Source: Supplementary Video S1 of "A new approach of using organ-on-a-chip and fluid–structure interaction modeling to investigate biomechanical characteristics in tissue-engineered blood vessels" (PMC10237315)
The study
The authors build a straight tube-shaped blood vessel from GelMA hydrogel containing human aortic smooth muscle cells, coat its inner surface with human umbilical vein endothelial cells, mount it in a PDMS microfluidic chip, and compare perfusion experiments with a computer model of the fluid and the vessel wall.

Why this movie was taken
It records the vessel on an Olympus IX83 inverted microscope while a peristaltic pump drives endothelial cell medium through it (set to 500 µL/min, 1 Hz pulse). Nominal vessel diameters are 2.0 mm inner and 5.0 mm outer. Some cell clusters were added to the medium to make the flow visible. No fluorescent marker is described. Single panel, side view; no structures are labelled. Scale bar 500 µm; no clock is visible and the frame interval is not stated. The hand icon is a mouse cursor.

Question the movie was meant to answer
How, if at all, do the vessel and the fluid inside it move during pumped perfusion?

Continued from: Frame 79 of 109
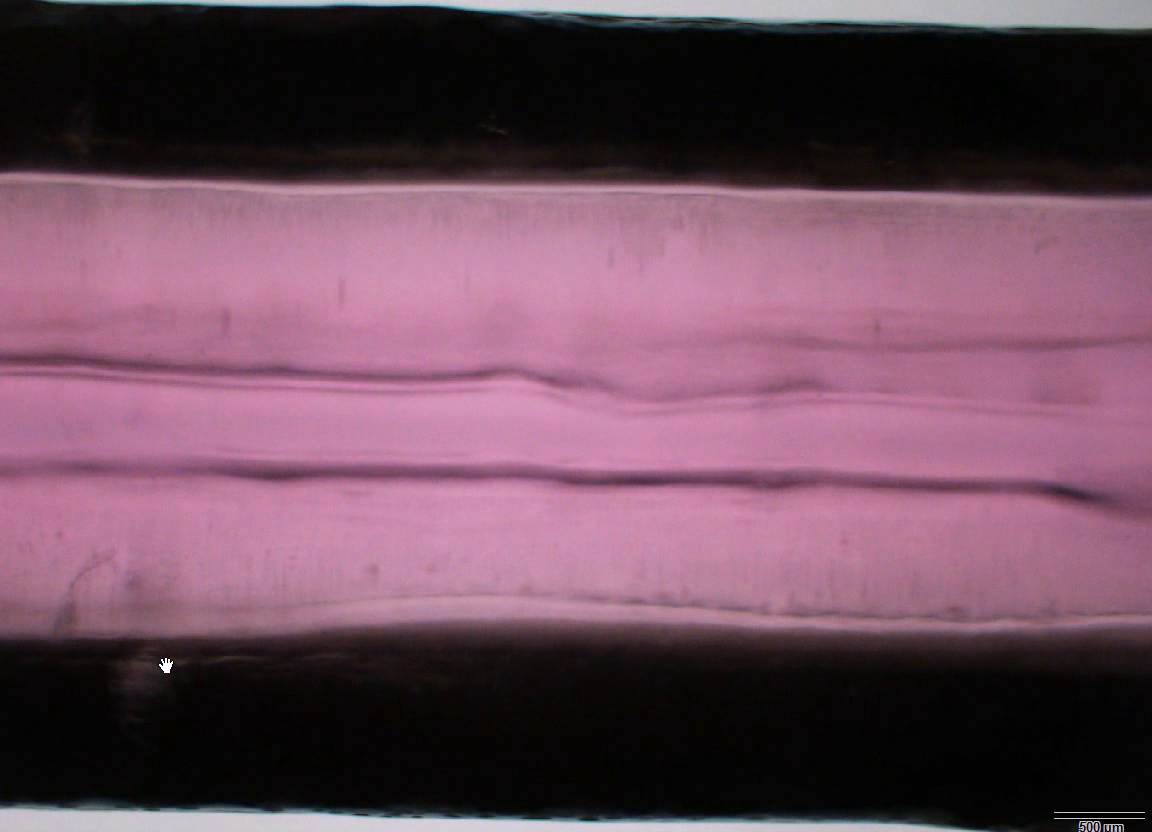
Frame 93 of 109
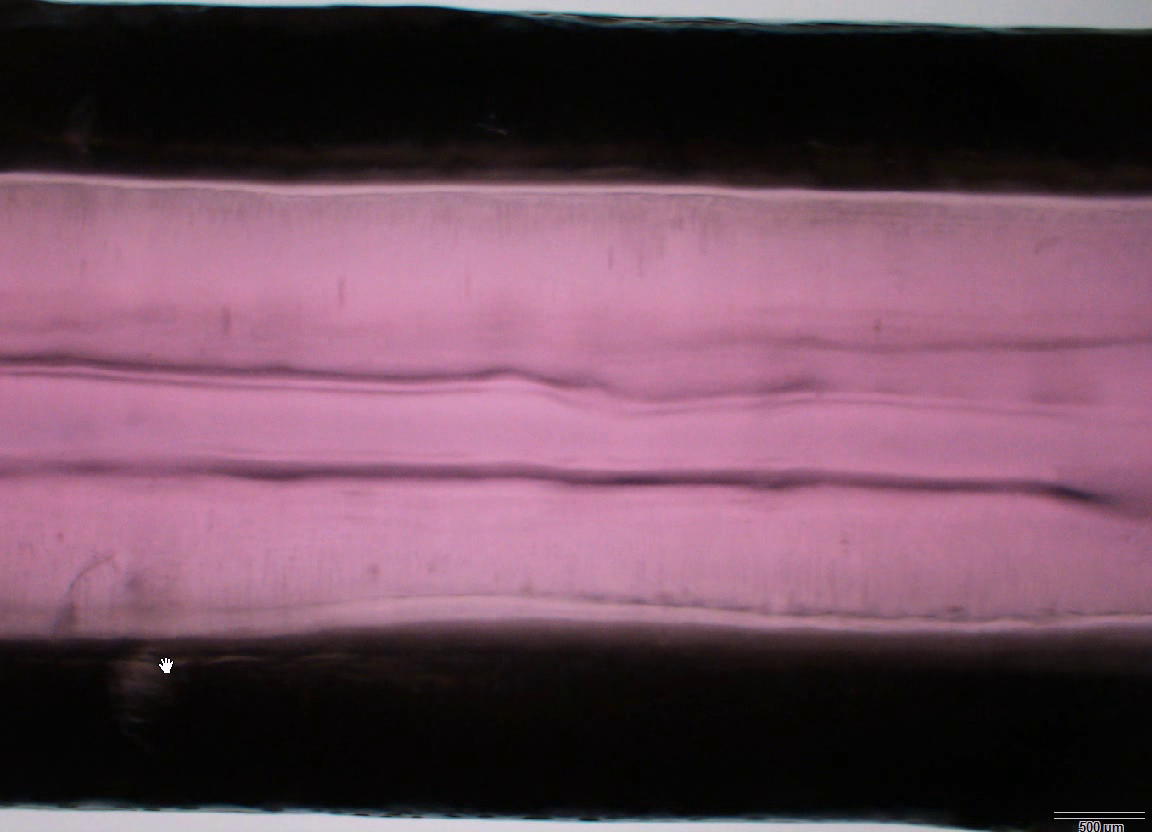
The vessel peaks and then eases for a third time, so luminal pressure probably overshoots and declines while the GelMA balances it elastically. The bore widens by about 8 µm more up to frames 83 to 85, then narrows by about 10 µm by frame 93, with both luminal borders sharing the reversal and the mid-lumen ridges fixed. The peak of about 3% and the slow decline repeat the first two cycles closely, so both belong to the waveform, which keeps the wall loaded for most of each cycle.

Creep under a held load would enlarge the bore, so the decline more likely reflects medium draining from the vessel. Forward drift of the faint texture, roughly 0.15 mm over this interval and mostly after frame 85, fits that reading.

The smooth muscle and endothelial cells stay under a slowly falling passive stretch, with no sign of active contraction. If the 36-frame cycle holds, recoil should come near frame 108.

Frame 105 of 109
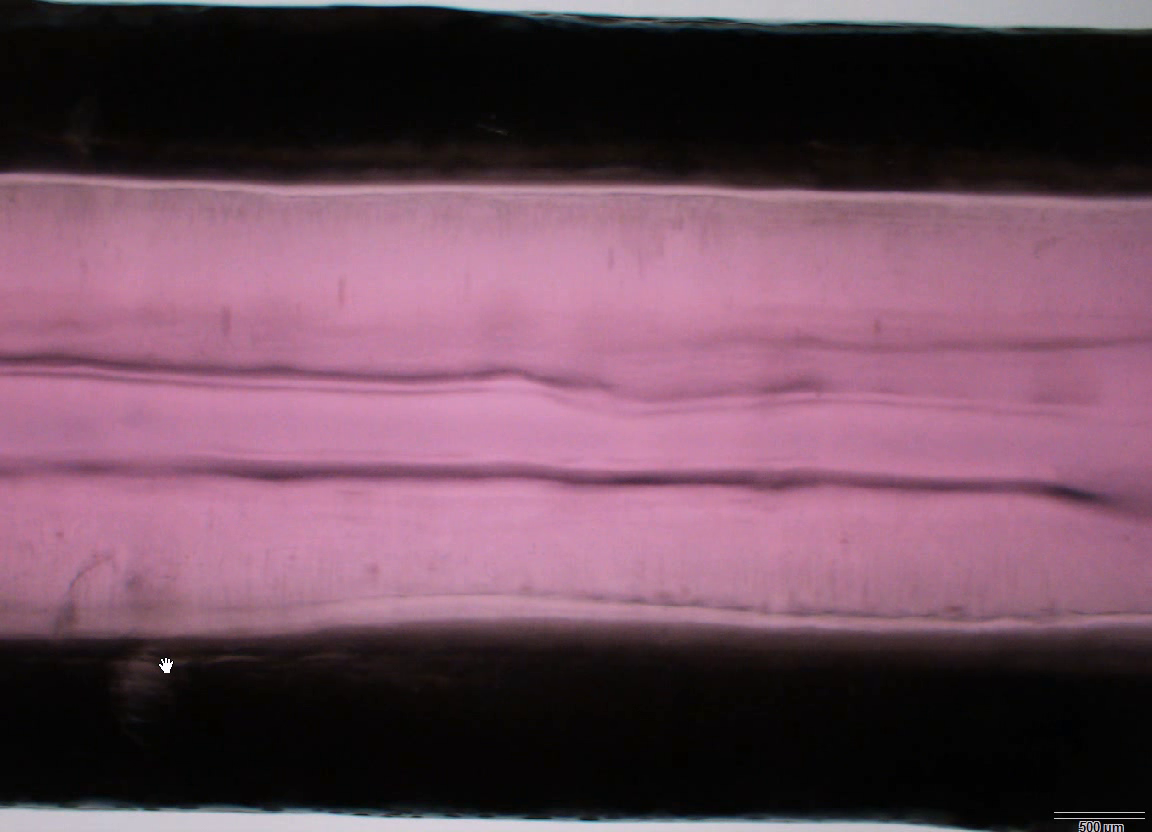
The vessel stays distended and eases by only about 4 to 5 µm more, so luminal pressure probably declines slowly along its plateau, balanced by elastic tension in the GelMA. Both luminal borders share the small inward movement, and the mid-lumen ridges hold. There is no early unloading and no outward creep. The plateau has lasted about 30 frames since widening began near frame 75, matching the earlier cycles, and recoil near frame 108 remains the test.

With the bore almost constant, inflow and outflow must nearly match. The fluid is not stalled, because the faint texture keeps drifting forward, by roughly 70 µm, more slowly than in the first half of this wide phase. If playback is 30 frames per second, a guess, that is under 0.2 mm/s, well below the millimetre or so that a mid-stream cluster should cover here. The moving material is probably out of the main stream, for instance near the wall, unless the true flow or playback differs from the settings. The sharper specks stay fixed to the wall.

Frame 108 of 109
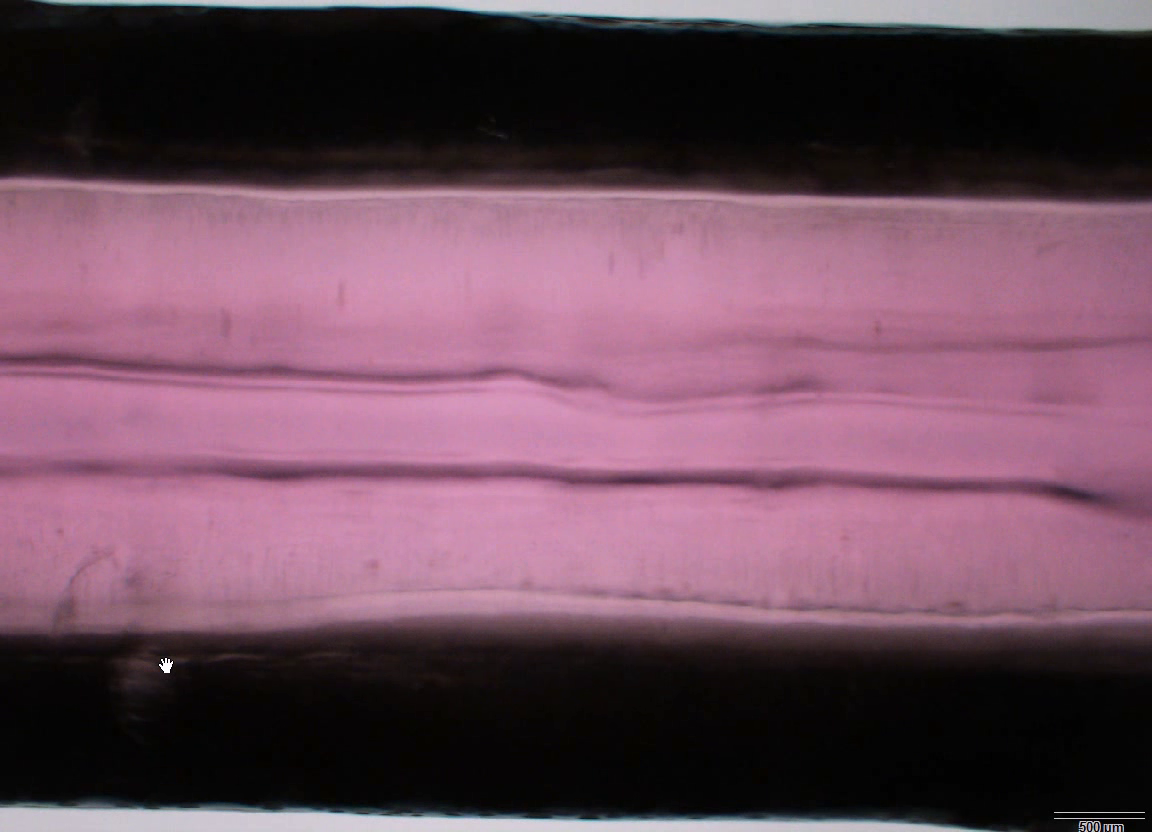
The vessel recoils a third time, as a 36-frame cycle predicted: luminal pressure has probably fallen again, so the GelMA network gives back stored elastic energy and passively unloads its smooth muscle and endothelial cells. The bore narrows by about 13 µm at frame 106, holds at 107 and narrows by another 30 µm at 108, together about 43 µm, or 1.8%. Both luminal borders, with the lower bulge and its attached specks, move inward by 20 to 23 µm, the mid-lumen ridges nearly hold, and the outer edges follow by about 7 to 8 µm, again showing radial shrinkage rather than chip drift.

The unloading is caught in two stages, as at frames 36 and 39, whereas frame 72 caught it in one. That fits a fast but continuous fall sampled at different moments. The bore is still above its narrowest, so it may not be finished.

Recoils near frames 36, 72 and 106–108 make a regular pump-driven waveform the best explanation and spontaneous contraction unlikely, although 1 Hz remains unconfirmed.

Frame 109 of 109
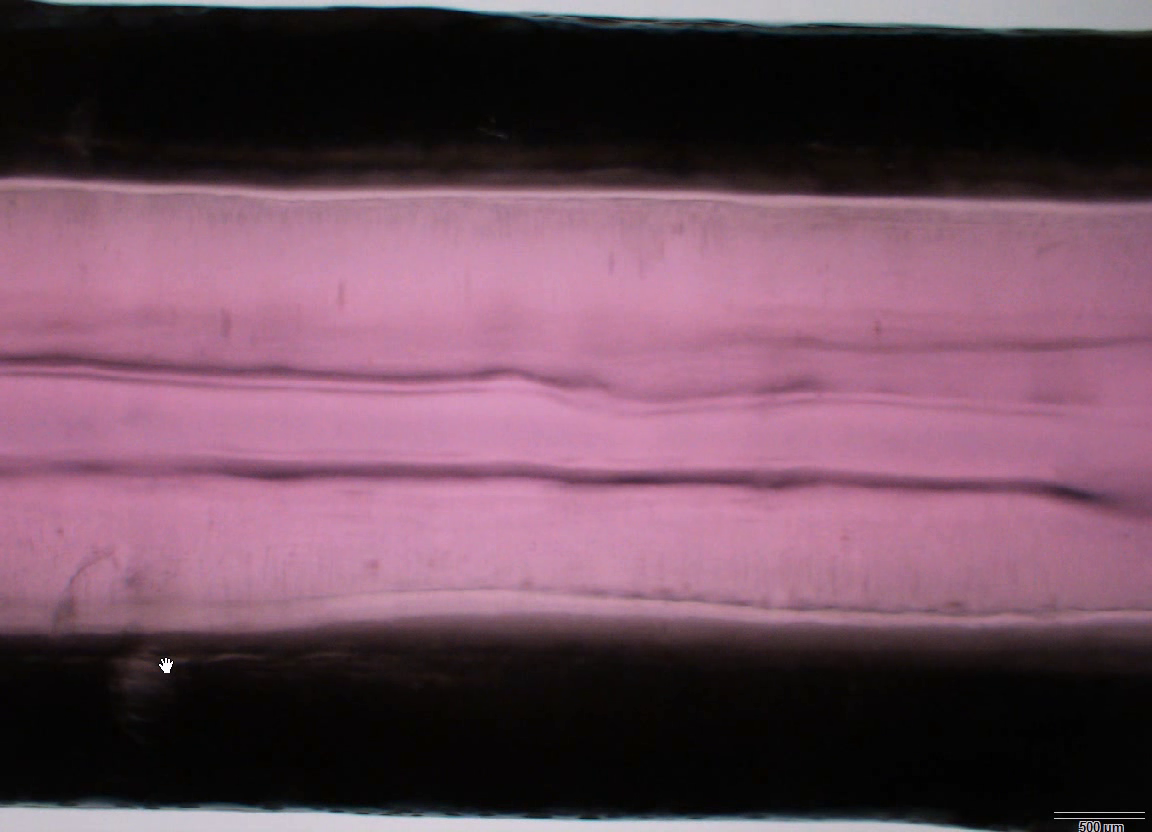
The vessel ends the movie near its narrow, unloaded bore, with no change from frame 108; this last frame looks like a repeat of the previous picture. The bore is still about 13 µm wider than in the opening frames and over 20 µm wider than after frame 72, so the GelMA network may not have released all of its stored elastic energy, and rebound or creep cannot be judged. The next widening, expected around frame 111, falls outside the recording.

Overall, the inner wall widens by about 3% and recoils every 36 frames or so, best explained by pump pressure passively stretching the gel and its cells. Within each wide phase the bore peaks and then eases, and the outer edges follow at about a third of the luminal displacement. A faint texture in the lumen moves forward during the wide phases and partly back around each refill, for a net advance of roughly 0.12 mm per cycle, so the medium probably moves forward on balance. The movie does not show active smooth muscle contraction, confirm 1 Hz, or give the mid-stream speed.

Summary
The vessel is a soft tube of GelMA with smooth muscle cells in its wall and endothelial cells on its inner surface. As luminal pressure rises, the gel probably stretches passively around the circumference and stores elastic energy, then recoils when pressure falls. The bore is narrow in frames 1–3, widens from frame 4 to a peak near 13–14, and eases slowly to frame 35. It recoils at 36 and 39, widens from 40 to a peak near 48, eases, recoils at 72, widens from 75 to a peak near 84, eases, and recoils at 106–108, ending nearly narrow. Both luminal borders move oppositely while the mid-lumen ridges hardly move, so the chip is not drifting. The full swing is about 70–80 µm, or 3% of the 2.4 mm bore. The 36-frame repeat favours pump drive over active smooth muscle contraction. The slow narrowing in each wide phase probably reflects falling pressure, since creep under load would widen the bore. The movie shows only about three cycles, has no clock and repeats many pictures, so the speed of recoil is uncertain.

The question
The movie answers this for the vessel and partly for the fluid. The inner wall pulses radially, best seen by comparing frames 3 (narrow), 14 (widest), 34 (eased), 39 (narrow), 72 (narrowest) and 84 (widest). The outer edges follow by up to about 13 µm, a third of the luminal displacement, and the wall shows no resolvable axial sliding. For the fluid, no discrete cluster can be followed, and the sharp specks move with the wall. A very faint texture across the lumen does travel along the axis: forward by roughly 0.2–0.25 mm in each wide phase, back by about 0.1 mm around each refill, and forward on balance by about 0.12 mm per cycle. This is probably material carried in the medium, so net movement with brief reversal is likely. It does not give mid-stream speed, which direction leads from the pump, or the 1 Hz rate.

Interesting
1. The vessel stays distended for about 32 of every 36 frames, with an early peak, a slow decline and a brief unloading. Cells would experience short relaxation from sustained stretch, unlike an arterial pulse. I am fairly sure of this shape because it repeats three times, less sure of its timing. Synchronised pressure recording and timestamped high-speed imaging would test it.

2. The medium seems to step back about half as far as it advanced, which would expose the endothelium to reversing shear. The drift looks similar across the lumen and, at a guessed 30 frames per second, is several times slower than the set mean flow. The moving material may therefore lie near the tube's floor, or even outside the lumen. Confidence is moderate for the motion and low for its location. Fluorescent beads imaged at known depths would settle it.

3. The outer edges move about a third as far as the luminal borders, less than the roughly half expected for an incompressible wall of the visible proportions. The chip may restrain the vessel, water may leave the gel, or the visible edge may not be the true outer surface. Confidence is low. Beads embedded through the wall would map strain.

4. Fine circumferential striations lie near both luminal borders, and specks line the lower one. The striations may be mould marks or aligned cells, and the specks attached clusters. Confidence is low. Actin and CD31 staining, with a cell-free cast as control, would distinguish them.

